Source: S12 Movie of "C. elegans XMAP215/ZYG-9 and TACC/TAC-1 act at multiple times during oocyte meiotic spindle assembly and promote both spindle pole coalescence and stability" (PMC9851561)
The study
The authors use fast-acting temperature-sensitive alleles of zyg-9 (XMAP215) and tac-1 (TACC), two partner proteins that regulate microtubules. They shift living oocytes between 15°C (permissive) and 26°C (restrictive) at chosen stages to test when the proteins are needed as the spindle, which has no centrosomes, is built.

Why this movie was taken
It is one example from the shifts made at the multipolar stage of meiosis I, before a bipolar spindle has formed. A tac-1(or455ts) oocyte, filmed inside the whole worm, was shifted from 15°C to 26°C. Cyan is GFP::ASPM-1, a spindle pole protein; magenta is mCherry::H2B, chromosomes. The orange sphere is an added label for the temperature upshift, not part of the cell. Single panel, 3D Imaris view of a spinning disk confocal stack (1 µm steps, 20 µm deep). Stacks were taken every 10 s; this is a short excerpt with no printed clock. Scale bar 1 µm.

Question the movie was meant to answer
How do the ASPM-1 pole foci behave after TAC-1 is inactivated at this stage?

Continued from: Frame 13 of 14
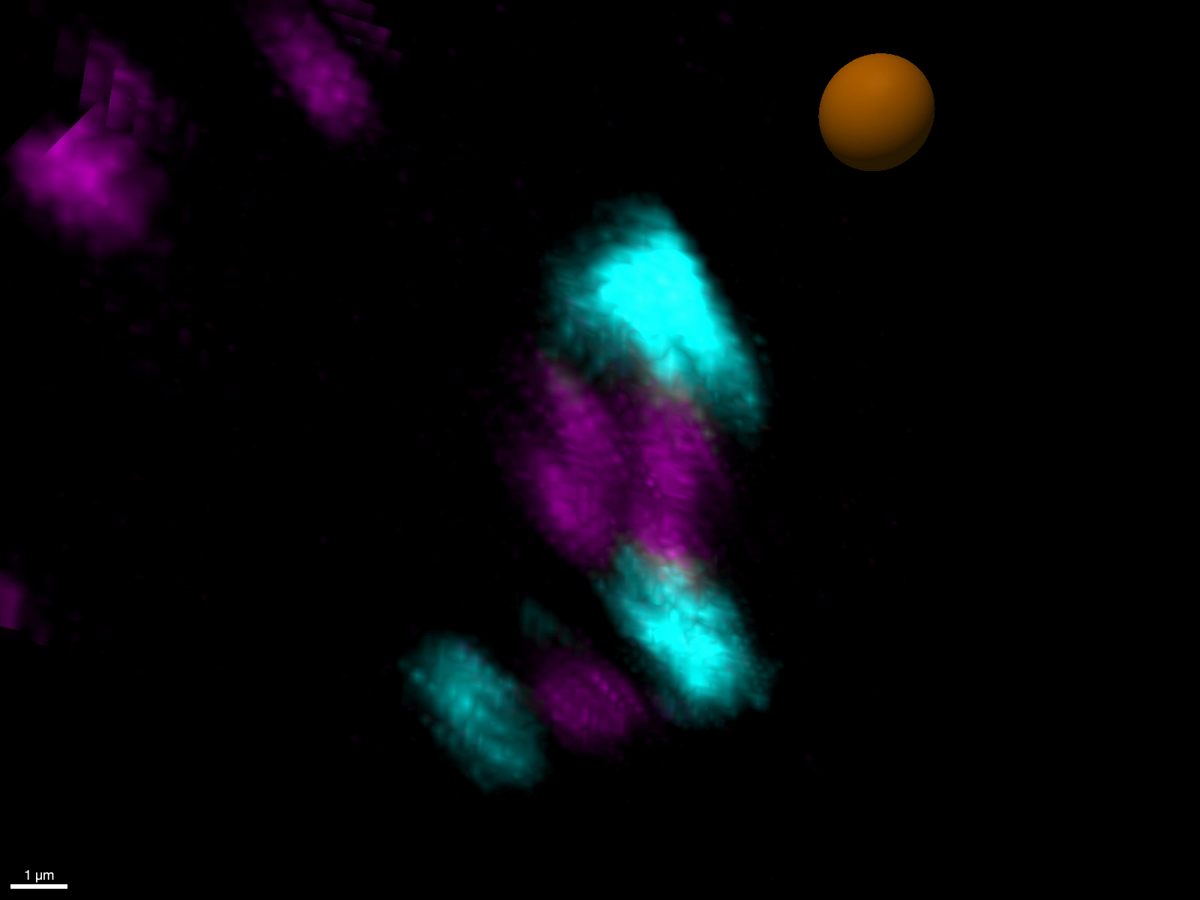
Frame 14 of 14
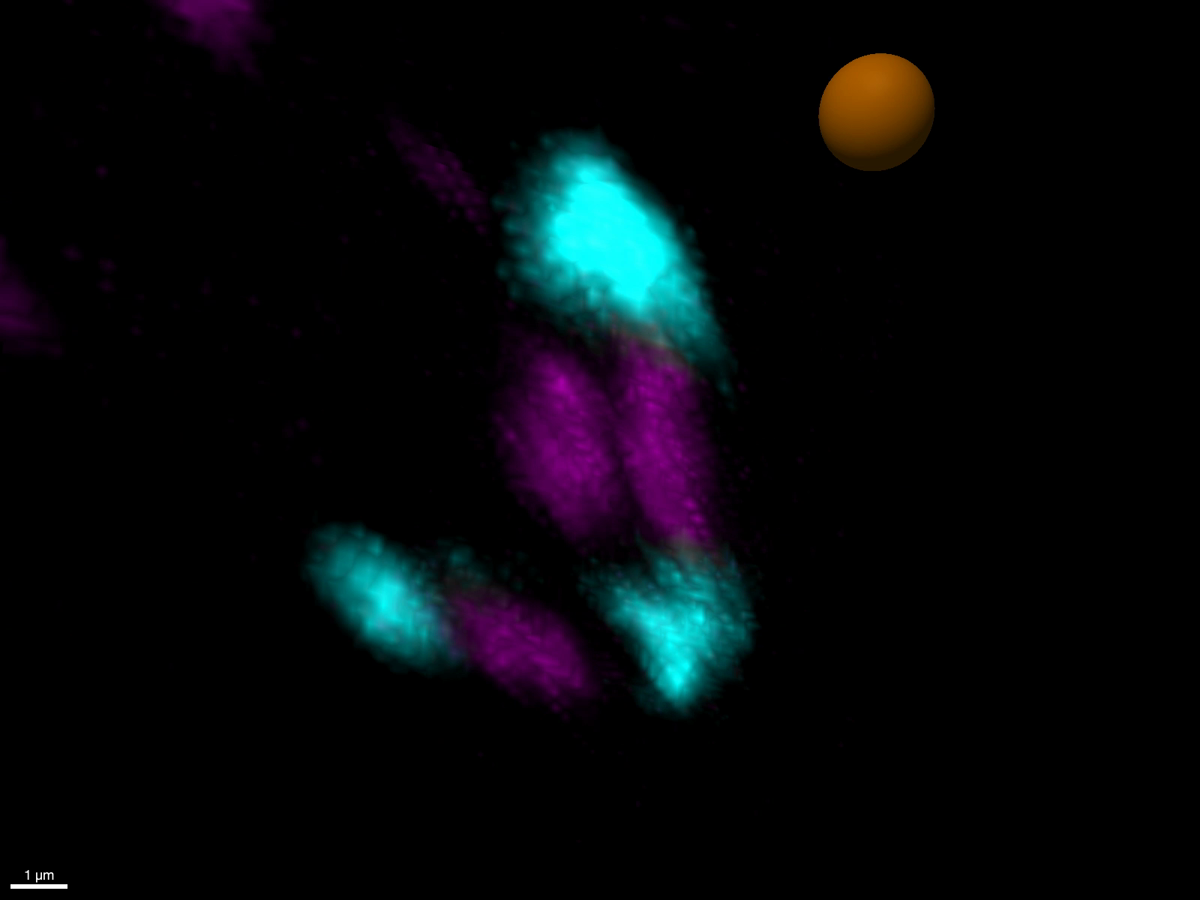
The spindle ends the excerpt with three poles: the satellite has become a distinct third pole, even though the original small pair has merged. Its ASPM-1 has brightened around a slightly shorter core, about 5 µm from the merged pole, up from 4 µm. The merged pole dimmed over the same step, by an amount comparable to the satellite's gain. Pole material may have shifted between them, though changing depth or view could give the same balance. The outlying bivalent points toward the satellite, tilted well away from the other bivalents, so it may lie along a side axis that helps keep this pole separate. It is longer than 10 s ago but no longer than earlier in the excerpt, so its length does not show stretching.

The merged pole now tapers to a bright tip and fans out toward the chromosomes, as expected if bundles converge outward. The large pole stays coherent, but its bright core has hardly regrown.

Large-to-merged spacing also grew, from 6 to 7 µm, but large-to-satellite spacing fell slightly. With the distant H2B bodies shifting too, tilt probably contributes to these changes. Homologues remain unsegregated. In earlier work, foci in control oocytes associated stably, whereas after ZYG-9 knockdown they fused and then often broke apart, with similar defects after TAC-1 knockdown (PMC7328010). This sequence fits that behaviour, but one oocyte cannot prove the cause.

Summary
A C. elegans oocyte has no centrosomes, so microtubules assemble around the chromosomes and their ends are gathered into ASPM-1-marked foci, which normally coalesce into two poles. This tac-1(or455ts) oocyte starts with three unequal poles around unsegregated bivalents (0 s), at an unknown time after the upshift. The two small poles draw closer with pauses (about 20–60 s) and appear to join by about 80 s. Meanwhile, one of them becomes two-lobed (about 50 s) and its outer fan becomes a separate ASPM-1 patch (about 60 s). Between about 100 and 130 s the merged focus changes shape repeatedly. The patch fades until about 100 s, then brightens, and over the excerpt moves from about 2 to 5 µm away, with an outlying bivalent between them. The largest pole changes size and shape but stays coherent. The oocyte therefore ends at about 130 s with three poles again, but not the original three: two foci joined while pole material separated into another. Homologues do not segregate. Microtubules are unlabelled, and rotation of the spindle makes exact distances uncertain.

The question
Partly answered. With the upshift marker on, the ASPM-1 foci remain dynamic: they can approach and apparently merge (frames 7–9), but the arrangement is not stably resolved. A patch separates from one focus (frames 6–7), persists (frames 9–11), and becomes a distinct third pole (frames 13–14). In earlier work, foci in control oocytes associated stably, but after ZYG-9 knockdown they fused and then often broke apart, and TAC-1 knockdown gave similar defects (PMC7328010). In the study's own multipolar-stage upshifts, the control ended with two poles about 460 s after the shift, whereas another tac-1 oocyte still had several foci 300 s after it. The excerpt therefore fits a role for TAC-1 in keeping coalescing poles together, and argues against a complete block to coalescence. However, the patch could have been a focus already present but overlapped in this view, rather than a true split. Bright cores are saturated, so transfer of ASPM-1 between foci cannot be measured. One oocyte and about 130 s, with unknown time since upshift, cannot establish the cause or final outcome.

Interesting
1. The outlying bivalent ends with ASPM-1 poles near both ends (frame 14), tilted away from the other bivalents. It may have its own side bundles, whose outward pushing or chromosome attachments keep the satellite apart. After ZYG-9 knockdown, small spindle-like structures often formed around individual or small groups of bivalents (PMC7328010). Position: fairly sure; mechanism: speculative. Label microtubules and kinetochores, then cut the bundles with a laser.

2. The largest pole stays coherent while the small ones merge and separate. Larger foci may have more crosslinks and so depend less on TAC-1. Moderately sure of the difference, unsure why. Measure total ASPM-1 per focus in 3D against splitting frequency in mutant and control oocytes shifted alike.

3. Merging and separation overlap in time, with fan material detaching as the core approaches its neighbour (frames 5–7). Neighbouring poles may compete for the same bundles, so a weakly held pole is divided. Speculative, because overlap in depth could mimic it. Photoconvert ASPM-1 in one focus to trace where it goes, and test whether reducing dynein changes the outcome.

